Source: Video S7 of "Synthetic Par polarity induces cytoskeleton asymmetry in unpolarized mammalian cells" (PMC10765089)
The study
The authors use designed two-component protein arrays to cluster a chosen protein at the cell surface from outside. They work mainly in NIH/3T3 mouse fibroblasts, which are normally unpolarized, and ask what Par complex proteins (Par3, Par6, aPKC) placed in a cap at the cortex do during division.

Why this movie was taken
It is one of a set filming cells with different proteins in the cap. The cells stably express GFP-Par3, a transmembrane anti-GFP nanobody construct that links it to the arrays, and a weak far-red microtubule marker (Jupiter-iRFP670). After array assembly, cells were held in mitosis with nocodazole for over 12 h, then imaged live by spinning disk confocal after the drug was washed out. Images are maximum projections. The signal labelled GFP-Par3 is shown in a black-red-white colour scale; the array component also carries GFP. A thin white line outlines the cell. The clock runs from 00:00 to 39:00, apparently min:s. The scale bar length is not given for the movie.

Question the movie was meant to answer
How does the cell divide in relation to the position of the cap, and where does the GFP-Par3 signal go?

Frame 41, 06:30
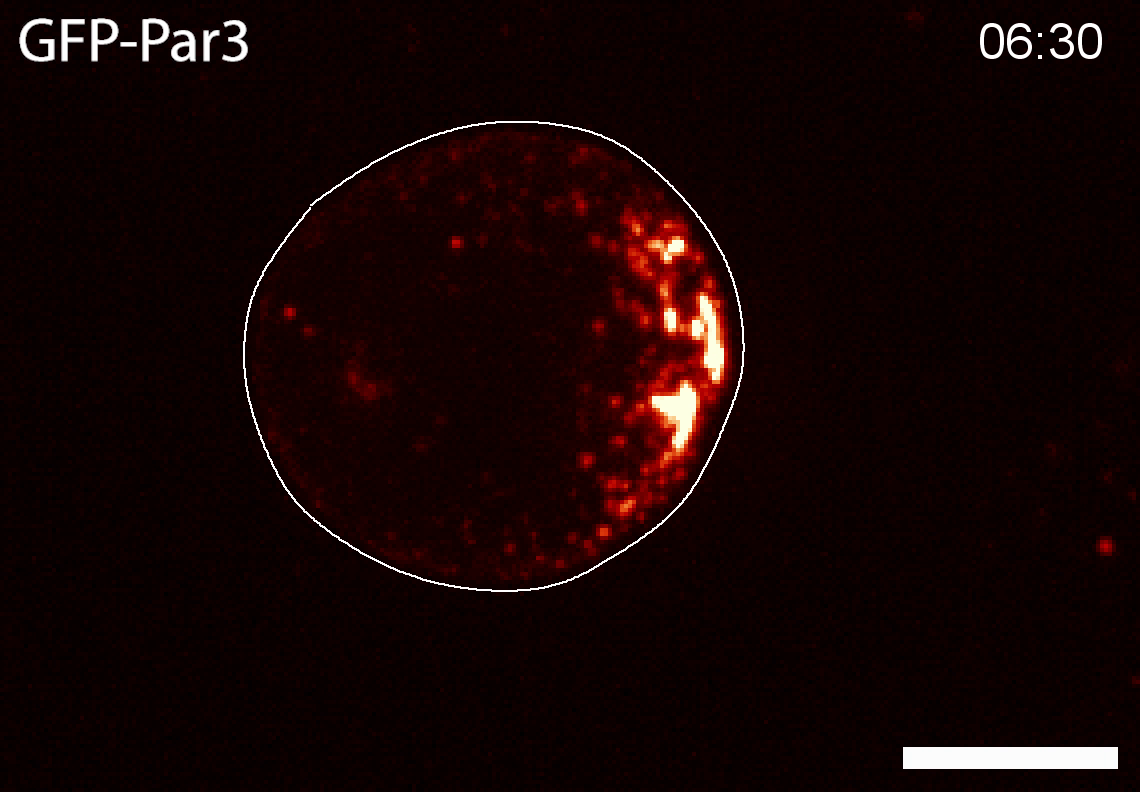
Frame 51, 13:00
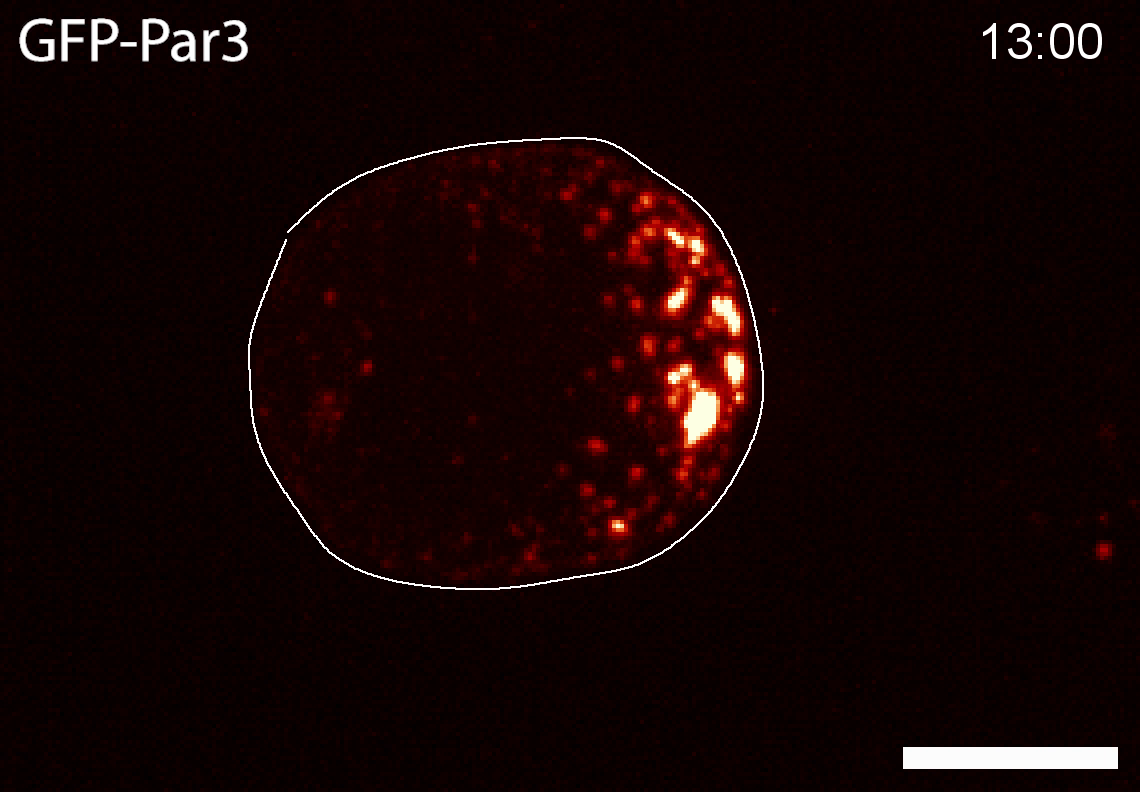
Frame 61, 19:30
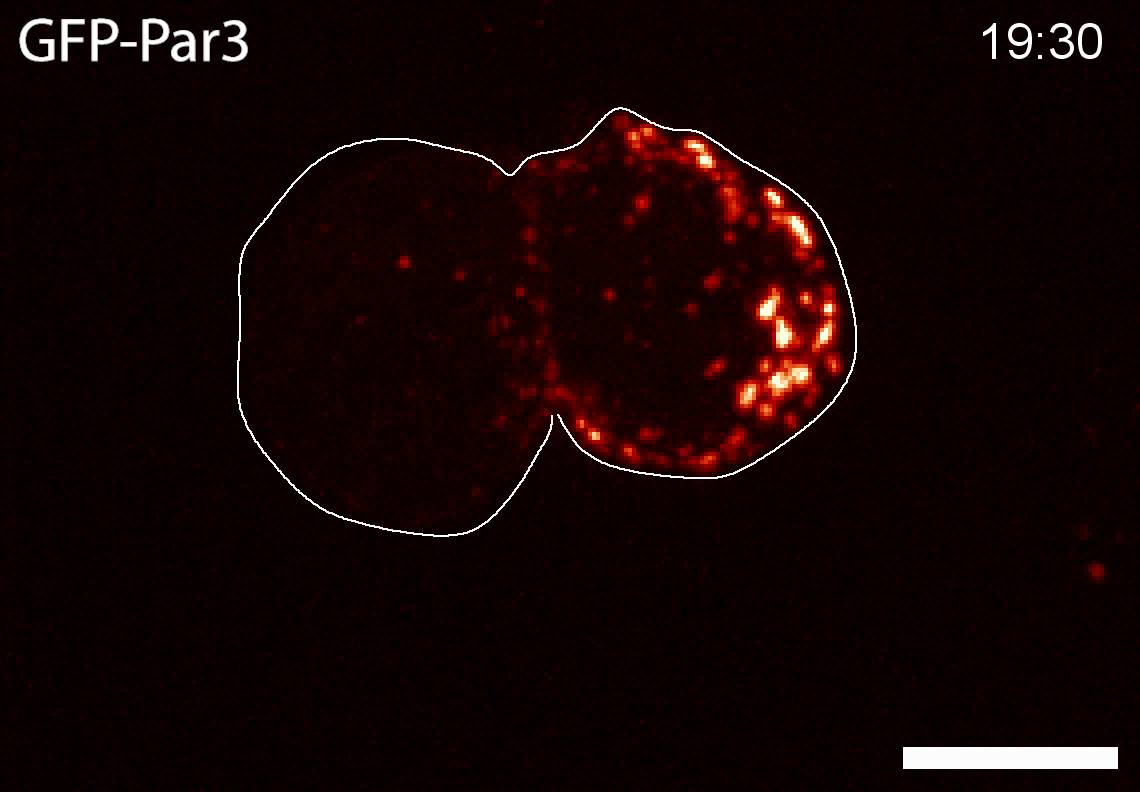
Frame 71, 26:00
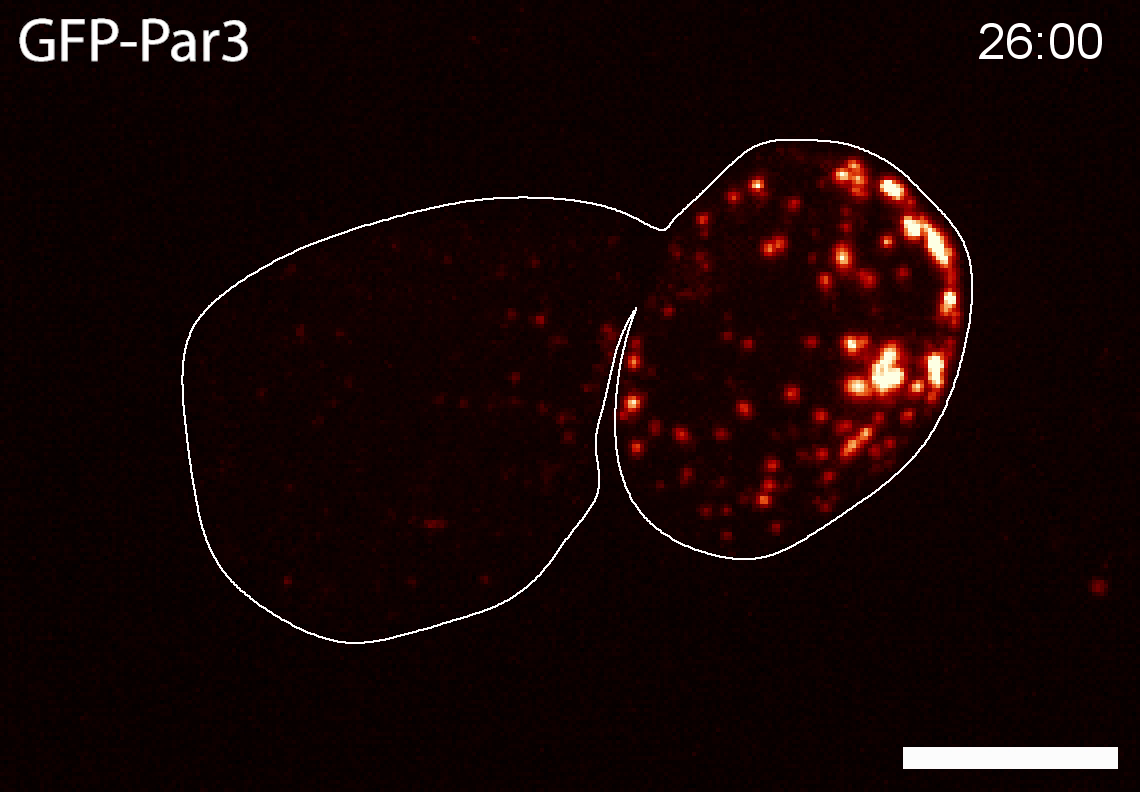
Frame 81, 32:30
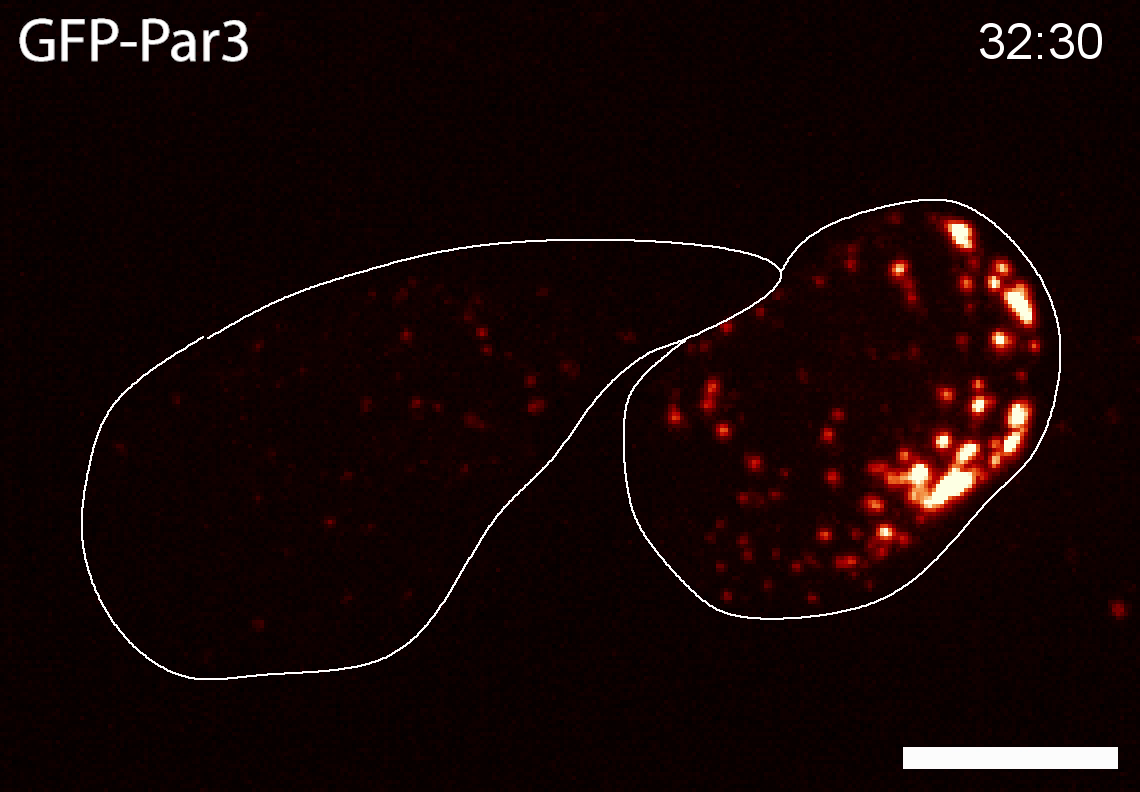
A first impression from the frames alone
The dividing cell extends mainly toward its cap, while the opposite pole stays nearly in place. Seen: from 13:00 to 19:30 the cap-side edge advances by a little under half a scale bar, while the opposite edge hardly moves. By 26:00 the cap pole has advanced about three times as far as the other pole has. A bright speck outside the cell stays nearly fixed along this axis and drifts slowly only across it, so field drift is unlikely to explain the difference. The notes describe elongation but not its one-sidedness. Established: in anaphase, polar cortex relaxes and yields to spindle and cytoplasmic pressure, and adhesion can anchor one side. Inference: the Par3/array-covered cortex may be softer or contract less, may receive a stronger spindle pull, or the cap-free half may simply adhere better. If the cap is a mechanically different cortex, it would bias shape as well as inheritance.

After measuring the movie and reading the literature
Dividing cell first stretches toward its Par3 cap
In this one cell the edge carrying the artificial Par3 cap moved far outward as the cell began to pinch while the opposite edge stayed put; the difference then partly evened out, one of four other cells dividing across a cap repeated it against a landmark, and its cause is untested.

The cause could not be tested: there is no adhesion, spindle, myosin or force signal, and no GFP-cap cell dividing across its cap. What can be tested is the motion itself.

A rounded mouse fibroblast carrying a Par3 cap divides so that the capped side becomes one daughter. The first reader saw that the early stretch is nearly all on the cap side. For the frames named, that is correct. The 130 frames contain seven images 6.5 minutes apart. The drawn outline follows the dim cytoplasmic edge. After correction by an outside speck, the cap pole moved 101 px outward between 13:00 and 19:30 and the other pole 3 px; by 26:00 the totals were 215 and 61 px.

The wider course weakens it. The cell already moved toward the cap before anaphase, and in the next interval the cap-free side moved further, 120 against 68 px. From the furrow, the halves grew 66 and 38 px, with nearly equal projected areas. Much of the one-sidedness is therefore a shift of the whole cell, plus a modest bias.

Among four other cells dividing across a cap, one repeats the pattern against a landmark: Par6, 163 against 3 px, with weak registration. Its cap-free side lies against a neighbour. aPKC has no landmark and reverses, aPKC-dead first goes the other way, and mInsc is balanced in the image frame. From the furrow, which needs no landmark, the cap half grew more in four of five cells, with aPKC-dead opposite. That speaks against anchoring as the whole story, but each condition is one chosen cell.

My best guess remains uneven holding: the cap-free half is anchored or blocked. The cap-free Par3 daughter later elongates while the capped one stays compact. Yet its edge moved inward before anaphase, so it was not fixed. Spindle pull is possible, since the paper shows LGN-dependent orientation, but the furrow moves away from the cap in two of five cells. A softer capped cortex lacks direct support; Flipper-TR lifetime is longer under arrays.

The source text, Fig 4, Fig S8 and legends examined report division angle and cap inheritance, not pole displacement. Greater expansion of the Par-bearing pole is known in fly neuroblasts, with earlier apical myosin clearing. At most this is a mammalian, synthetic case of a known kind. The decisive test is bead-corrected pole tracking in many cells, including GFP-cap cells that by chance divide across the cap, scored for adhesion and neighbour contact.

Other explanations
1) Cap-directed spindle pull shifting spindle and furrow (about 25%). FOR: the paper shows Par6 caps orient division through LGN, and mInsc/LGN caps orient it too; furrow lies capward of the old midline in 3 of 5 (Par3 27, Par6 58, aPKC 34 px, uncorrected). AGAINST: it lies away from the cap in 2 of 5 (mInsc -71 then -44; aPKC-dead -11), although both orient division; by eye the spindle in another Par3 cell (Fig 4B) is roughly central. 2) Softer or less contractile capped cortex (about 15%). FOR: the cap half grows more from the furrow in 4 of 5; cap signal spreads at 19:30 (horizontal SD 26 to 53 px). AGAINST: aPKC-dead opposite; spreading may be projection and new shape; Flipper-TR lifetime is higher under arrays (higher membrane tension and/or packing), though that is membrane, not cortex. 3) Landmark, drift-correction or projection artefact as the main cause (about 10%). FOR: one main fiducial of unknown height; the authors drift-corrected by cross-correlation; a faint speck pairing suggests a -18 px shift. AGAINST: such errors are small against about 100 px. 4) Chance variation between single chosen cells (about 5% alone).

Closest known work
Nearest opened: PMC5680339 (passages). Fly neuroblasts clear myosin from the apical pole first and expand apically more than basally; same direction relative to the Par pole, but with myosin imaging, perturbation, many cells and unequal daughters. Left as new: only that a synthetic cap cell in unpolarized mouse fibroblasts shows a similar early bias, in 2 landmark-supported cells. It cites Connell et al. 2011, 'Asymmetric cortical extension shifts cleavage furrow position in Drosophila neuroblasts' (not opened; search a check did not return it), nearest by title. PMC7617542 (opened): same group's protocol; passages read do not mention unequal extension. Abstract openings only: PMC9928585 (branched actin at one pole sets daughter size), PMC8490981 (actomyosin lost from both poles), PMC7614879 (retraction fibres and respreading).

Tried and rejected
Brute-force registration gave no output, replaced by masked correlation. Its corrections for aPKC (all), aPKC-dead 13th-image interval 41-51, most of mInsc and GFP were rejected: correlations mostly 0.1-0.3 with implausible shifts up to 70 px; raw values are given instead. Par6 over two intervals (+231/-23) has correlation only 0.19. '3 of 3 wild-type Par caps' was rejected because aPKC has no landmark and reverses. Cap spreading as proof of cortical stretch was rejected (projection, saturation). GFP as negative control was rejected (division runs along the cap). mInsc capped half larger in projected area (2.5, then 1.8 to 1) is one cell and not volume; areas in the others are 0.94, 1.27, 1.02 and 1.10, so no general size claim.

